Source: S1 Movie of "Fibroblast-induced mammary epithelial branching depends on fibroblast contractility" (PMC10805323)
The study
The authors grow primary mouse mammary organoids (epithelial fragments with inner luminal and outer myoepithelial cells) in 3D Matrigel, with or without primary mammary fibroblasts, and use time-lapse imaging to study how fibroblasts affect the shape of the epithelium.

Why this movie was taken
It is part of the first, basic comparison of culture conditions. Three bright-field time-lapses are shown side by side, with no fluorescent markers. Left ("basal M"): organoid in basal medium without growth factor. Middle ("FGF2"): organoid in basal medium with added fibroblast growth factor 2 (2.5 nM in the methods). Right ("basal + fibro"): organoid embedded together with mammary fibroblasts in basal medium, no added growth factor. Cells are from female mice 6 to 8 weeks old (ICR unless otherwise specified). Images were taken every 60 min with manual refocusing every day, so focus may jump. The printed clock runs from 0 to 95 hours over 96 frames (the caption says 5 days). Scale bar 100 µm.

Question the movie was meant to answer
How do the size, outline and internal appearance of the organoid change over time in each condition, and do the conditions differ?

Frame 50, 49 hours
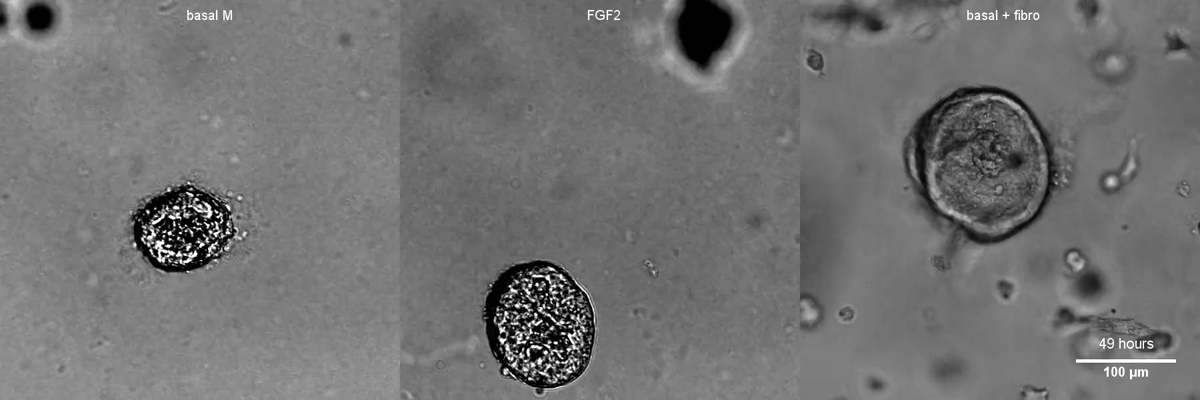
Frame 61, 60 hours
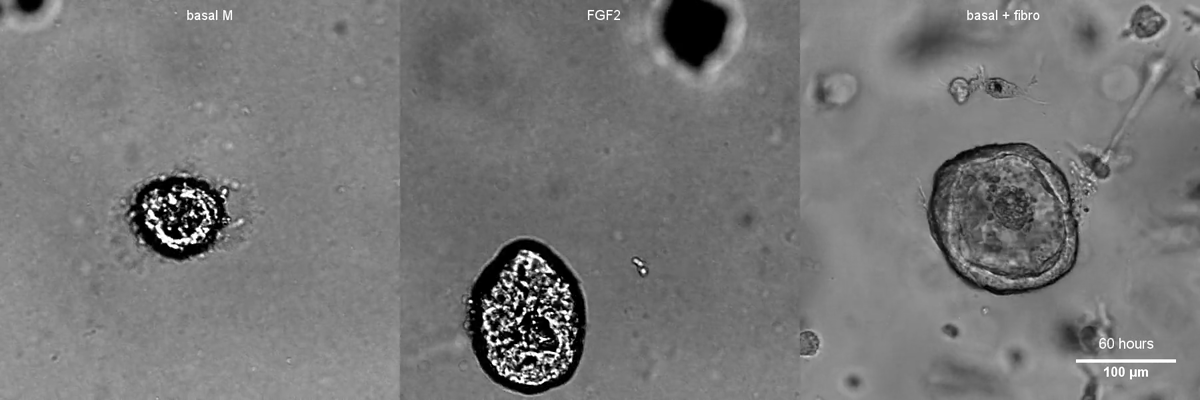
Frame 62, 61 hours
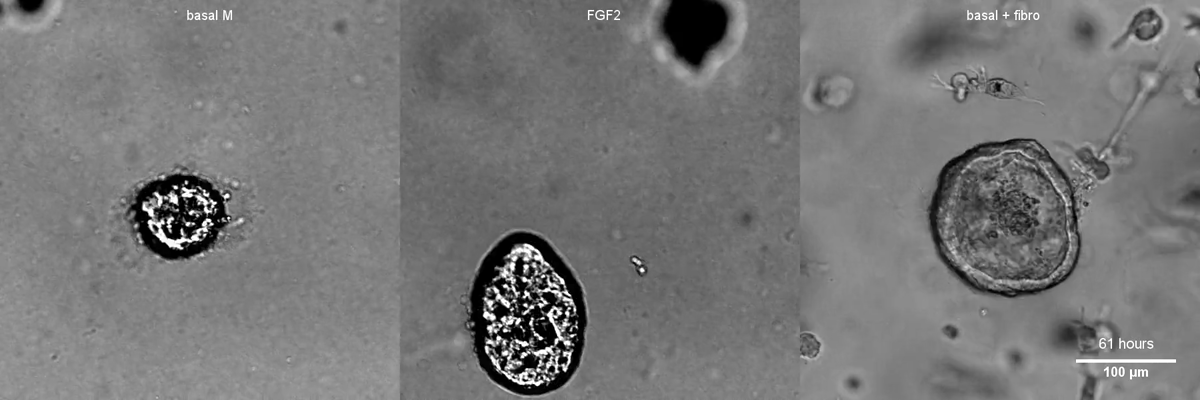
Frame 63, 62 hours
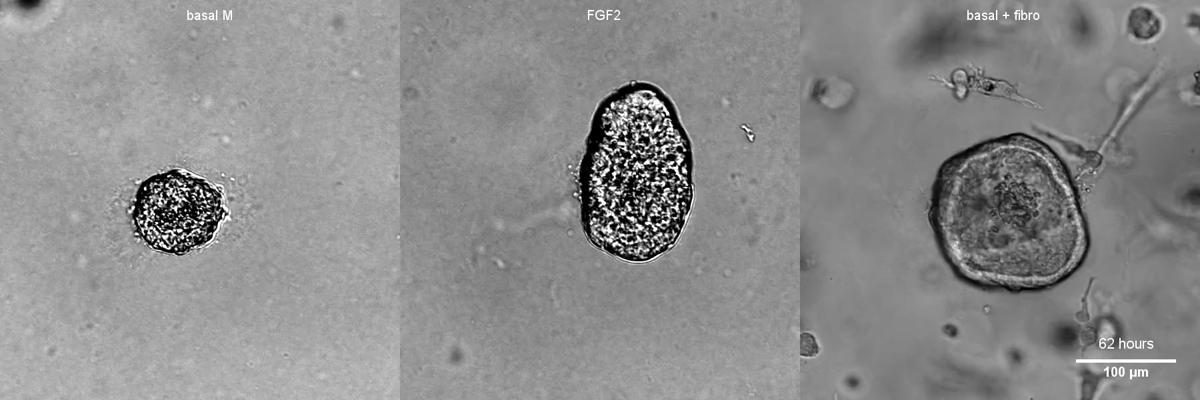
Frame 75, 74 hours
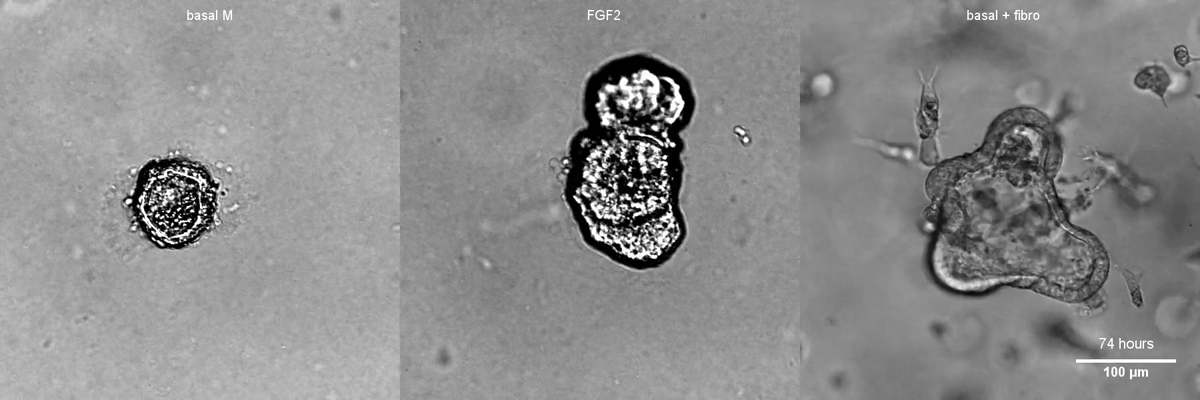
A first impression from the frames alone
The wall bulges toward the fibroblasts before it folds inward at the same place. Seen: a fibroblast with a long straight process (very roughly 80 µm) keeps its tip parked near the wall for hours while its body stays far out. At about 61 h the facing wall bulges slightly toward the cells. After the body reaches the flank (about 64 h) the wall straightens, then becomes a deepening cleft by 70-74 h. Inference: the mechanical effect may change sign. A cell anchored in the outer gel and pulling radially would draw the wall outward, whereas cells gathered on the surface and contracting along it would constrict it. The switch to folding may therefore need the body to arrive and reorient, not just contact. The bulge is small and a focus change could contribute to it.

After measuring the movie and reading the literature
Bulge and fold form at different wall sites
The cyst wall facing a long-armed connective-tissue cell does not clearly bulge and then fold in at one spot: the bulge forms beside the fold and becomes a bud, while the facing wall was already flat or slightly dented before the cell arrived.

The decisive tests, 3D imaging, gel-bead displacement and laser cutting, cannot be run on these files, and drift correction failed because landmarks disagree. What follows concerns shape, not force.

The claim was that the cyst wall nearest a long-armed fibroblast is drawn outward, then folded inward at the same place once the cell body arrives.

The cast is real. From 54 to 61 h a fibroblast body lies 130-150 µm from the wall with a long process aimed at it; at 62-65 h it closes in, and by 70 h a deep cleft is present. The frames used lie between two jumps, although the optical section changes within them.

The sequence at one place is not established: 0 of 1 cleft at that site has an outward phase at its centre. Against a best-fit ellipse, the facing sector (15-30 degrees) stays within +0.4 µm or inward and reaches about -15 µm. The outward shoulder lies 40-60 degrees away and becomes the upper bud. Before frame 63 the tip is 42-51 µm from the wall in this plane. The wall advances 22 µm toward the cell, but whole-cyst shift and growth account for that.

Some measurements go the other way. At 45 degrees the wall goes from +2 to -4 µm and back. In the S5 control organoid two edge sectors change sign by a few pixels. A finer S5 map, at three thresholds, shows that 0 of 3 inward cores were ever outward, and that a neighbouring bump slides sideways past the edges. Noise of ±3 µm or more in earlier frames limits all small deviations, including the early inward one.

In S2 and S5, 2 radial contacts sit on bumps that become lobes. Both bumps predate clear contact, so cause is open.

The source paper already reports inward folding at fibroblast contacts, neck-located fibroblasts and the need for contractility. Its figures show approach on long processes, one ending in a cone on the wall. A reviewer noted that curvature in this movie seems to emerge before fibroblasts arrive; the authors answered that earlier contacts precede it. Stromal cells pulling basement membrane is known in cancer.

Verdict: the parts are real in one organoid, the reversal at one spot is not supported, and neighbouring bud and cleft formation is the simpler reading.

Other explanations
1. True sign change at one spot: about 6%. For: 45 deg in S1; -90 and 20-30 deg in S5. Against: no outward phase above 0.4 px at 0-30 deg in f58-72; no outward phase in the S5 cores; tip 42-51 px away beforehand.
2. Whole cyst drawn or migrating toward the fibroblasts: about 10%. For: centroid shift about 19 px along that axis in 7 h, while one sharp in-focus landmark moves 5 px left and 7 px up. Against: other landmarks diverge, some out of focus; tilt, z-shift or gel creep fit; debris between is overtaken, not drawn outward.
3. Focus or section change alone makes the shoulder: about 6%. For: section changes in f55-64. Against: the shoulder persists and becomes a bud.
4. Curvature precedes fibroblasts, which only stabilise it: not excluded for this cell; other contacts occur earlier according to the authors.

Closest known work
PMC10805323 (source; opened in passages): nearest. Same movie; fibroblast contact and contractility give inward folding. No outward phase found. Nothing established here is left as new.
PMC5640679 (opened in passages): cancer-associated fibroblasts pull and stretch basement membrane toward themselves; blebbistatin blocks widening of laser-made holes. Same: stromal cells can pull outward. Differs: colon cancer invasion through mesentery, no fold.
PMC6514079 (abstract only): about one in ten gut organoids move through Matrigel and most others rotate; relevant to the whole-cyst shift; no fibroblasts.
PMC8239290 (abstract only): lung epithelium extruding through a mesenchymal orifice.

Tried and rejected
First contour tracker jumped to the inner wall at f66, 67, 72, 73; replaced by a continuity-constrained one checked on overlays, which still cuts the bud at f73, so f73 is not used. Global registration and out-of-focus landmarks gave inconsistent drift. The dark-band outline gave the same pattern as the outer edge. Positive control: the measure picks up the visible cleft and buds in f70-72. S2 red outline loses dim buds after about f90-94, so later S2 radii are not used. S5 repeated at three thresholds with the same cores. Searches found no outward-then-inward report; limited.

